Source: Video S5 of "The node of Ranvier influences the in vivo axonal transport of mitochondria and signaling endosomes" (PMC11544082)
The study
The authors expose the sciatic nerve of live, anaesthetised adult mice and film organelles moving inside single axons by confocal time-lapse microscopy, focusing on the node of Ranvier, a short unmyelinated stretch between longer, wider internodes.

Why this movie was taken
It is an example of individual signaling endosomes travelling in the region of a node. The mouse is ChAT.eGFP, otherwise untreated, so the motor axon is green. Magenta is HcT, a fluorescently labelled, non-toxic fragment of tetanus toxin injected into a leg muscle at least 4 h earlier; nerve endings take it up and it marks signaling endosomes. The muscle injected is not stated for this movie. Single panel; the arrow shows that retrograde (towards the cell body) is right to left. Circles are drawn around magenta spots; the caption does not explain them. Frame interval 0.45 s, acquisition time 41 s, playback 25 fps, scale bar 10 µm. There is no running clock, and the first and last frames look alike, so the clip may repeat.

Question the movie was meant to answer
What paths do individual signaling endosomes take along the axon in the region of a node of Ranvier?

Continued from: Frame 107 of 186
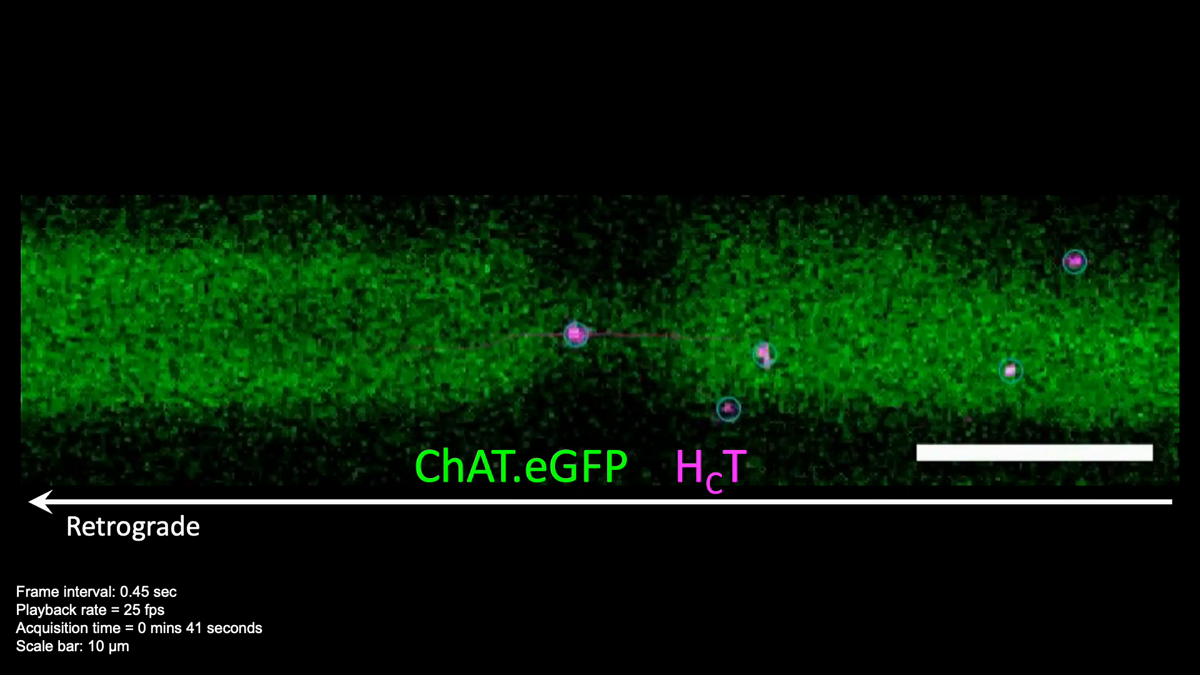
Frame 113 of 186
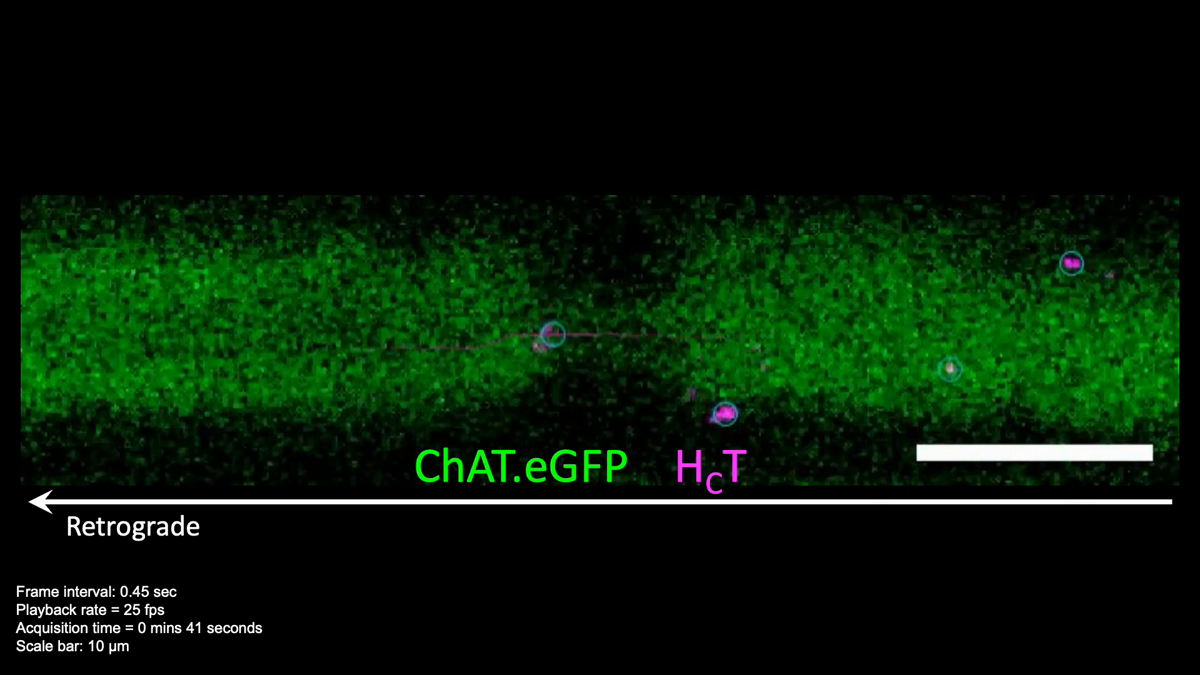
The nodal signaling endosome is still creeping: it advances about 0.5 µm in each of two acquisitions, then its position stalls at the border of the soma-side internode. That averages roughly 0.75 µm/s over 1 µm, so the slow phase continues. On the last acquisition its HcT breaks into faint patches, one slightly ahead and off the midline; this may be the carrier turning, or a second endosome.

The newer core endosome jumps about 2.2 µm (near 5 µm/s if in one acquisition), moves barely 0.4 µm more, then stops about 11 µm short of the node. Pausing therefore also happens in the wide internode, which weakens the case that constriction alone slows cargo.

The bright parked endosome almost vanishes without a displaced spot appearing. Because the HcT signals near the node change in opposite directions, the core ones dimming while the node-adjacent marginal one roughly doubles, a small local depth shift or tilt of the nerve is likelier than departure or cargo loss; the trailing endosome, farther away, keeps its brightness.

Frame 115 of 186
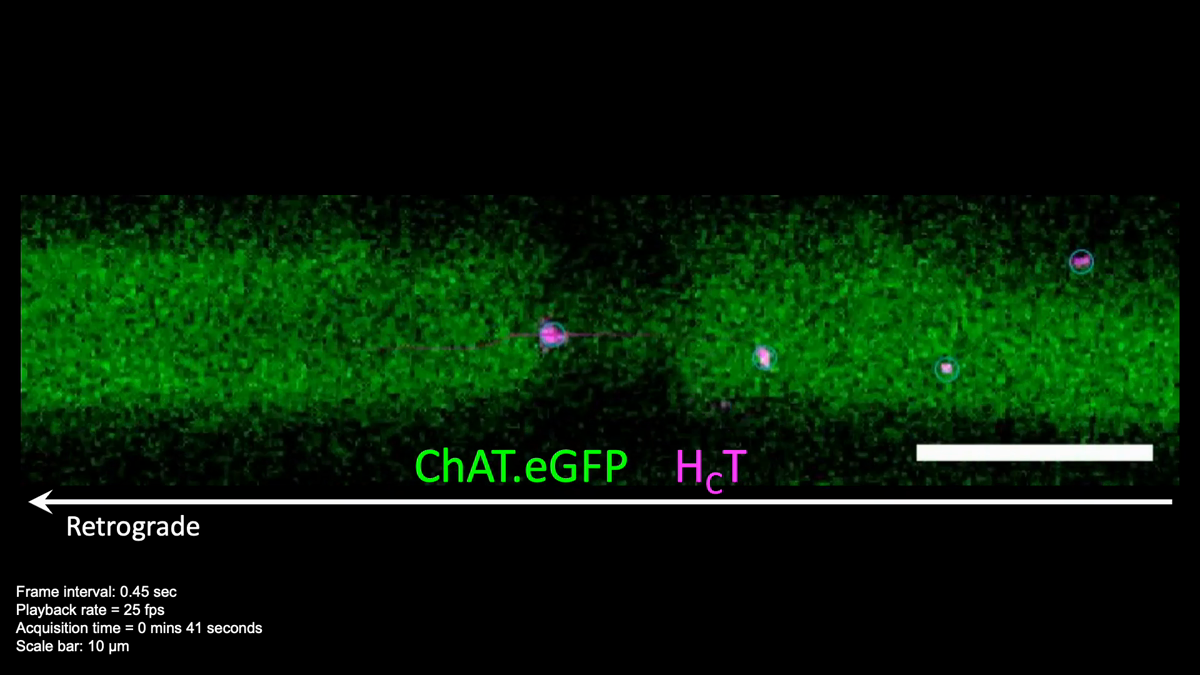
No carrier makes clear progress in this single acquisition. The nodal signaling endosome is still held at the soma-side end of the neck: its HcT is again a bright, mostly compact spot at the same place. The off-midline patch I saw has merged back into it, leaving only a faint fringe, so a turn or a second endosome now looks less likely than distortion by movement of the nerve.

The bright parked endosome before the node reappears at its old position, which confirms that it neither left nor lost its cargo. Meanwhile the node-adjacent marginal endosome nearly disappears, while the more distant trailing one hardly changes. This opposite change in core and margin beside the node is what a small depth shift or tilt of the living nerve would produce, reversing the previous one.

The newer core endosome remains paused, its 0.15 µm change being within jitter. The trailing one sits about 0.4 µm farther back, too little during such tissue movement to call a reversal.

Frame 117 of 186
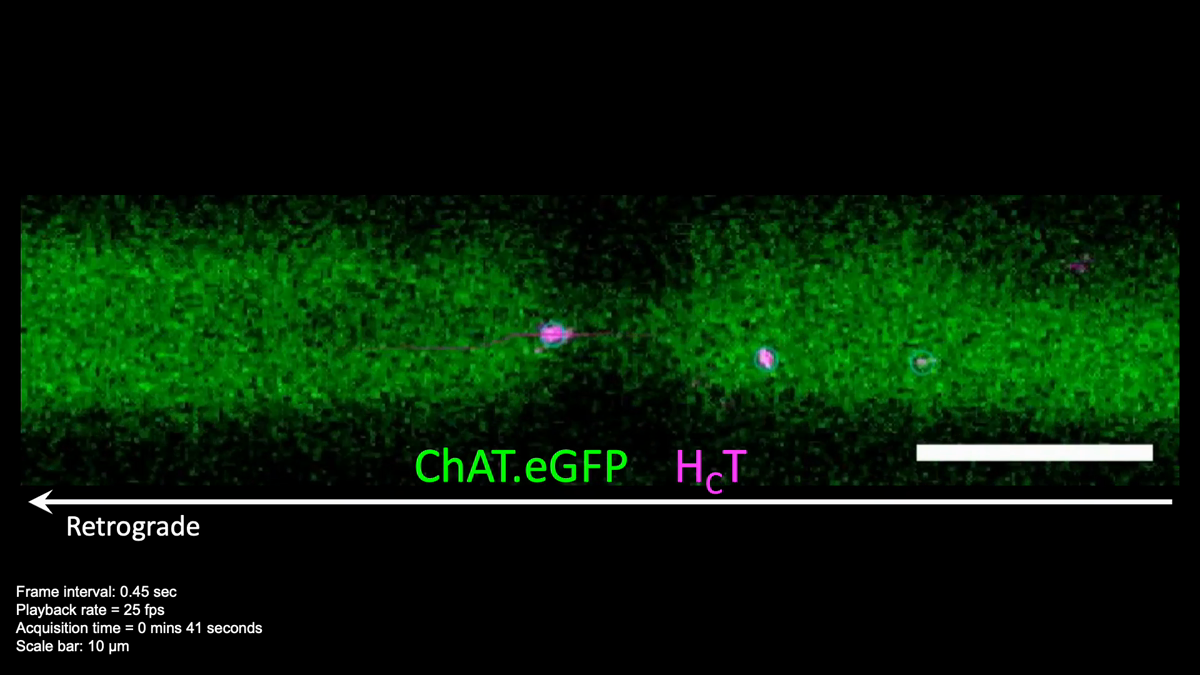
The newer core signaling endosome ends its brief pause and runs again, about 1 µm toward the soma in one acquisition (roughly 2.3 µm/s). It stopped for only an acquisition or two, so dynein probably disengaged briefly or met a small obstacle and then re-engaged. It also shifts about 0.25 µm toward the midline, too little to call a track change. Its HcT spot becomes dimmer and slightly drawn out along the axon. The trailing endosome loses about half its HcT signal in the same acquisition, so a small depth shift of the nerve may contribute, although the parked and nodal endosomes stay bright; movement during the scan could explain the drawn-out shape.

The nodal endosome remains held at the soma-side end of the neck, now for about 1 s. With another carrier in the same axon running at normal speed, this halt is local to that endosome or its position, but one carrier cannot tell a nodal barrier from an ordinary pause.

The trailing endosome fades without travelling and loses its circle, and the node-adjacent marginal one is barely detectable.

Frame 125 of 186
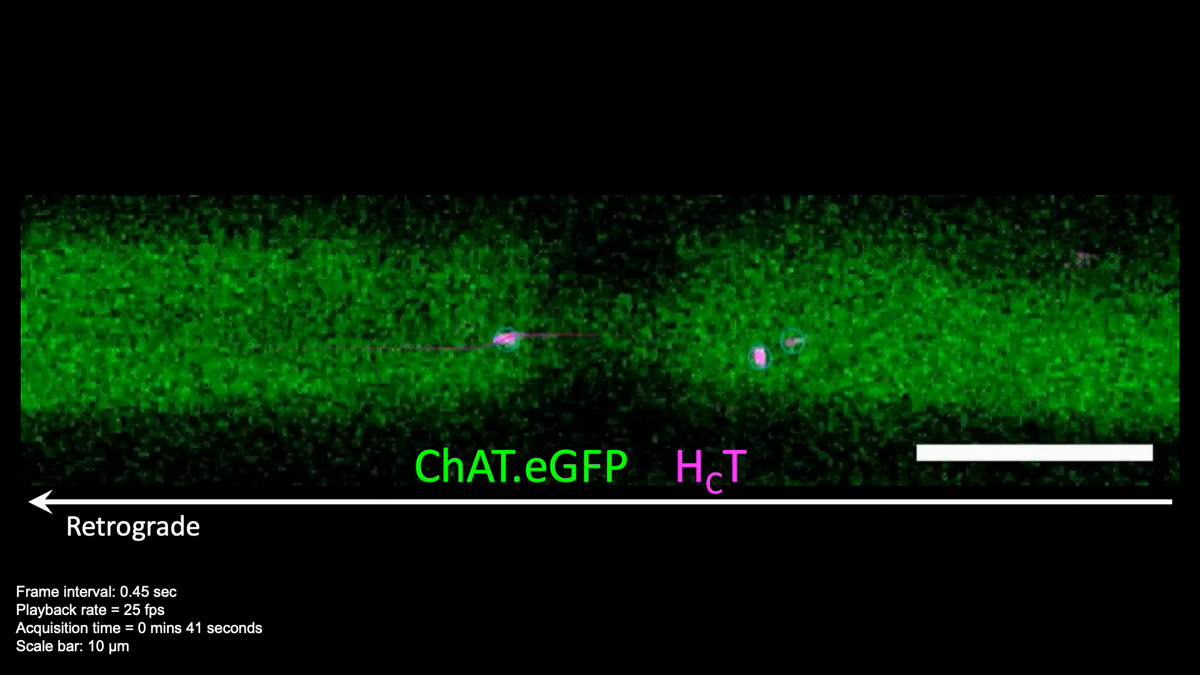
The first signaling endosome followed through the node has now completed its crossing: it leaves the neck and enters the eGFP-filled soma-side internode. After its halt it advances about 2 µm in four acquisitions, roughly 1.1 µm/s, with the last step shortest. Its HcT spot becomes elongated and tilts slightly off the midline at the end, as if starting along an oblique microtubule into the wider axon. It stays slow after leaving the constriction, so a narrow neck alone does not explain its speed; fewer engaged dyneins, or obstacles in the paranodal region just beyond, are possible.

The newer core endosome meanwhile covers about 5.5 µm at an uneven 3 µm/s, and drifts nearly 1 µm sideways into line with the node. That alignment begins well inside the internode, without the first carrier's looping detour, so approach routes differ between carriers. It is now just behind the parked bright endosome and slightly to one side, but has not passed it.

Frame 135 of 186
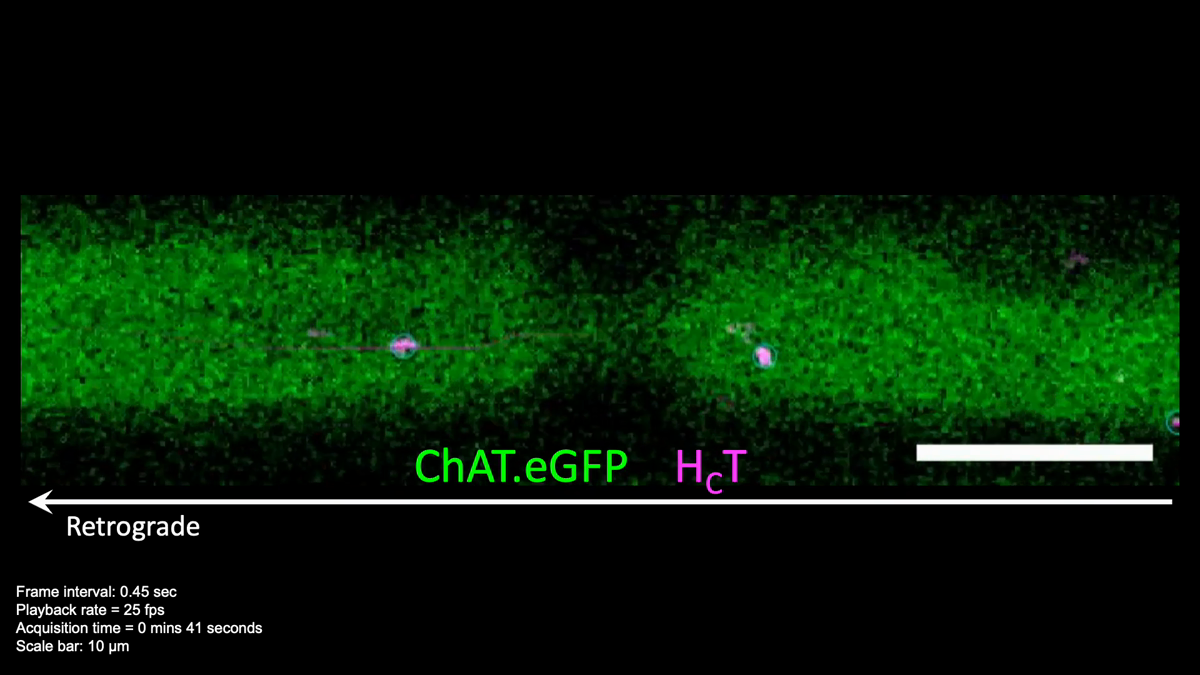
The endosome that crossed the node regains speed inside the soma-side internode. It makes one more short, slightly oblique step, then runs straight along the axon at about 2.7 µm/s before easing to about 1.7 µm/s, covering 4.3 µm in five acquisitions. Its slow phase therefore ended only about 2 µm beyond the neck. This fits hindrance through the node and probable paranode, followed by fuller dynein engagement, but one carrier cannot exclude an ordinary slow run.

A fainter HcT endosome becomes visible about 2 µm ahead and runs at roughly 3 µm/s along a parallel path 0.5-1 µm away, widening the gap. It is too far ahead to be the newer core carrier, and its crossing was not seen.

That newer carrier probably advances about 2 µm past the parked endosome, then lingers as spread-out, uncircled HcT at the mouth of the node. Two more arrive at the muscle end: a faint carrier in the axon's core, advancing about 1 µm, and an endosome on the margin opposite the stationary trailing one.

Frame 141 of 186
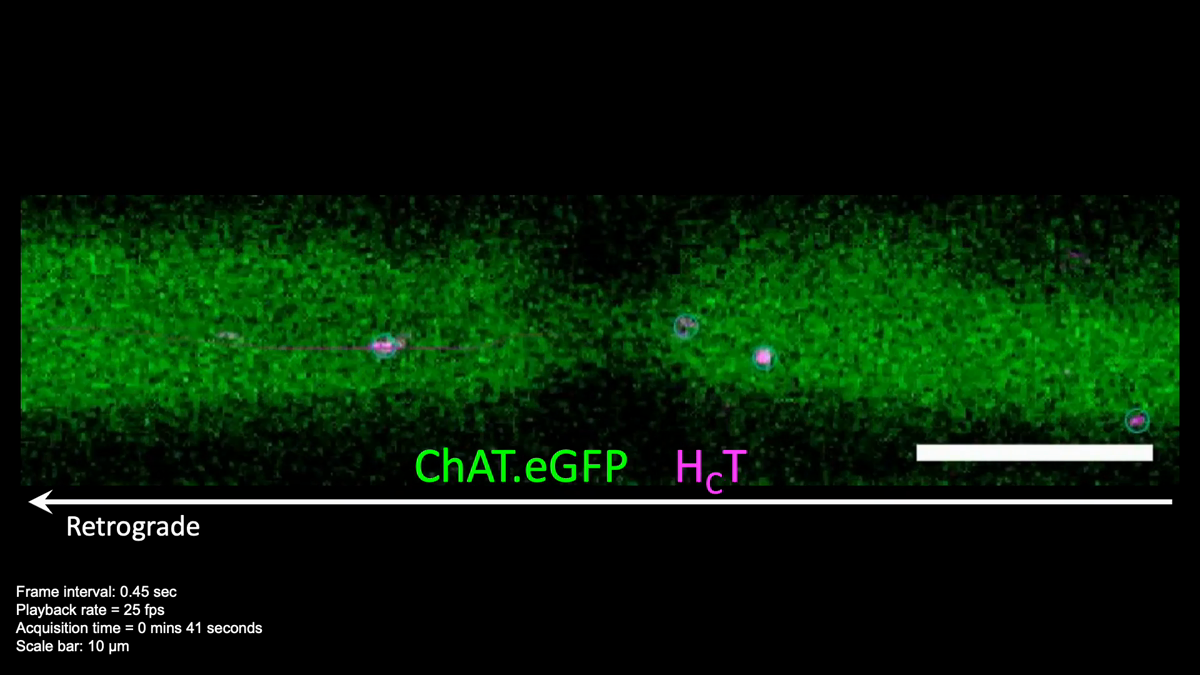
The carriers on the soma side run at independent speeds. The faint leading signaling endosome keeps going at about 2.8 µm/s, but the one that crossed the node slows, gaining only about 0.8 µm in three acquisitions after a small backward displacement of about 0.4 µm, close to jitter. Their gap widens from roughly 3.7 to 6.5 µm. This pause, well beyond the neck, shows that slowing is not confined to the node and weakens the view that leaving it restores steady full-speed transport. A fainter HcT patch now sits just behind the slowed carrier, either a second endosome catching up or part of its own spread-out signal.

The newer core endosome becomes distinct again. After lingering beyond the parked one, it advances about 0.5 µm, then nearly 2 µm in one acquisition (around 4 µm/s), reaching the node's muscle-side edge slightly off the midline. It has not crossed, but entry is not limited to one approach line.

The recent arrival advances unevenly along its margin, about 1.6 µm; the parked and trailing endosomes remain stationary.

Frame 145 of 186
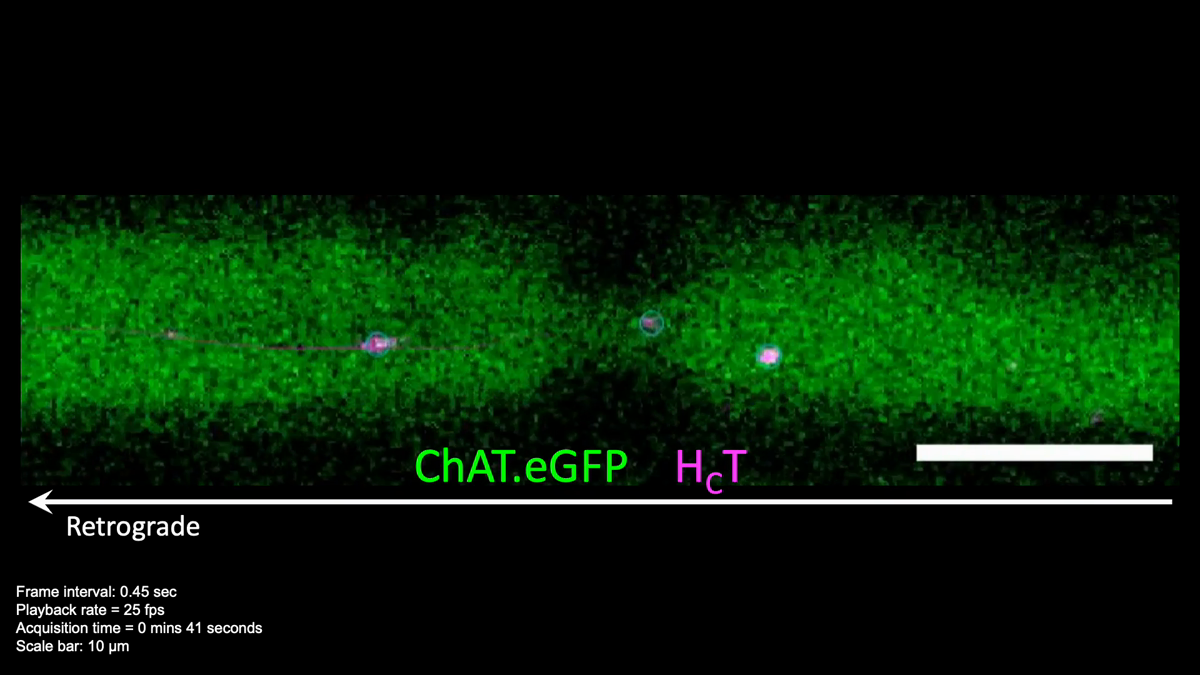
The node has taken in a second tracked signaling endosome, which almost stops just inside the constriction. The newer core carrier runs about 1.4 µm in one acquisition (roughly 3 µm/s), leaving the eGFP-filled internode slightly off the midline. It then gains only about 0.1 µm in the next, within jitter. The first carrier also slowed in the neck, but farther along, so the node may hinder cargo without one fixed stopping point. A one-acquisition halt could equally be an ordinary dynein pause, like this carrier's earlier stop in the internode.

On the soma side, the faint leader continues at about 2.7 µm/s, while the first carrier through the node stays nearly paused. The HcT just behind it neither separates nor overtakes, so part of the same spread-out signal now seems likelier than a second endosome.

The recent margin arrival jumps about 1.7 µm, then stops and dims. The stationary trailing endosome also fades while the parked core one stays bright, consistent with another small depth shift rather than departure.

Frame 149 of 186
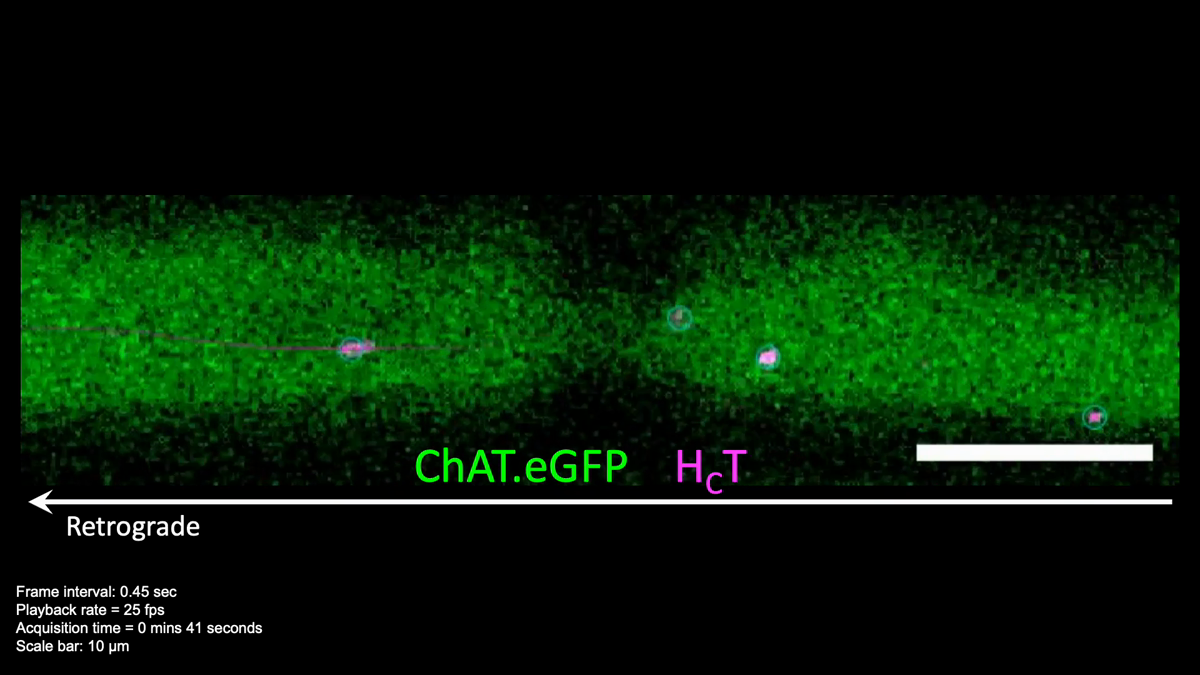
The second carrier fails to commit to the node: after its brief halt just inside the neck, this signaling endosome backs up about 1.2 µm toward the muscle in two acquisitions (roughly 1.3 µm/s), returning to the muscle-side edge of the constriction. The parked endosome beside it ends where it began, so nerve movement does not explain the reversal. Kinesin may have briefly won over dynein, or the carrier may be backing around an obstacle or switching microtubules. The first carrier also reversed before entering, so retreat near the mouth may be part of finding a route through, though an earlier carrier backed up well inside the soma-side internode too.

On the soma side, the first carrier resumes at a modest 1.3 µm/s. Its HcT tail travels with it, favouring one elongated endosome or two moving together over an independent follower. The faint leader runs about 1.4 µm, then fades before reaching the edge of the field, probably by changing depth.

The recent arrival on the far margin brightens again in place, so it is pausing rather than gone. The trailing endosome on the opposite margin is now too dim to detect; nothing shows it moving off, so a depth change is the likelier reason.

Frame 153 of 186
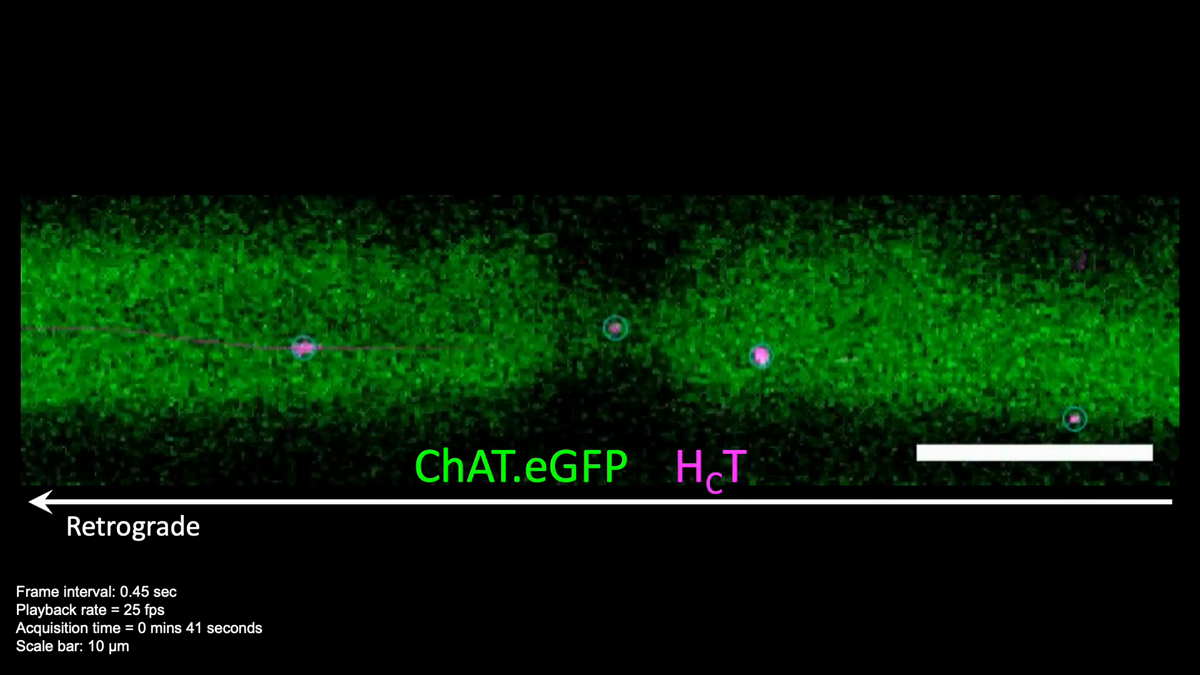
The second carrier's retreat was only temporary: this signaling endosome reverses again and is drawn into the middle of the node. It advances about 2.7 µm in two acquisitions, at about 2.4 and then 3.6 µm/s, passing its earlier halt by about 1.5 µm while drifting some 0.4 µm toward the midline. Dynein has probably regained control, perhaps on a better-placed microtubule. This fast passage through the outer neck weakens the idea that constriction always slows cargo; the carrier has yet to exit.

On the soma side, the first carrier accelerates to about 2.1-2.6 µm/s, and its HcT tail shrinks into a compact spot, favouring one endosome over two.

In the muscle-side internode, the faint carrier in the core runs about 3.3 µm toward the node at roughly 3.7 µm/s. The paused arrival on the margin shifts about 0.9 µm toward the soma on the last acquisition. The parked core endosome shifts about 0.3 µm the same way, so nerve movement may explain part of this, but the arrival is probably starting to run again. The trailing endosome reappears faintly at its old place on the opposite margin, so it had not left.

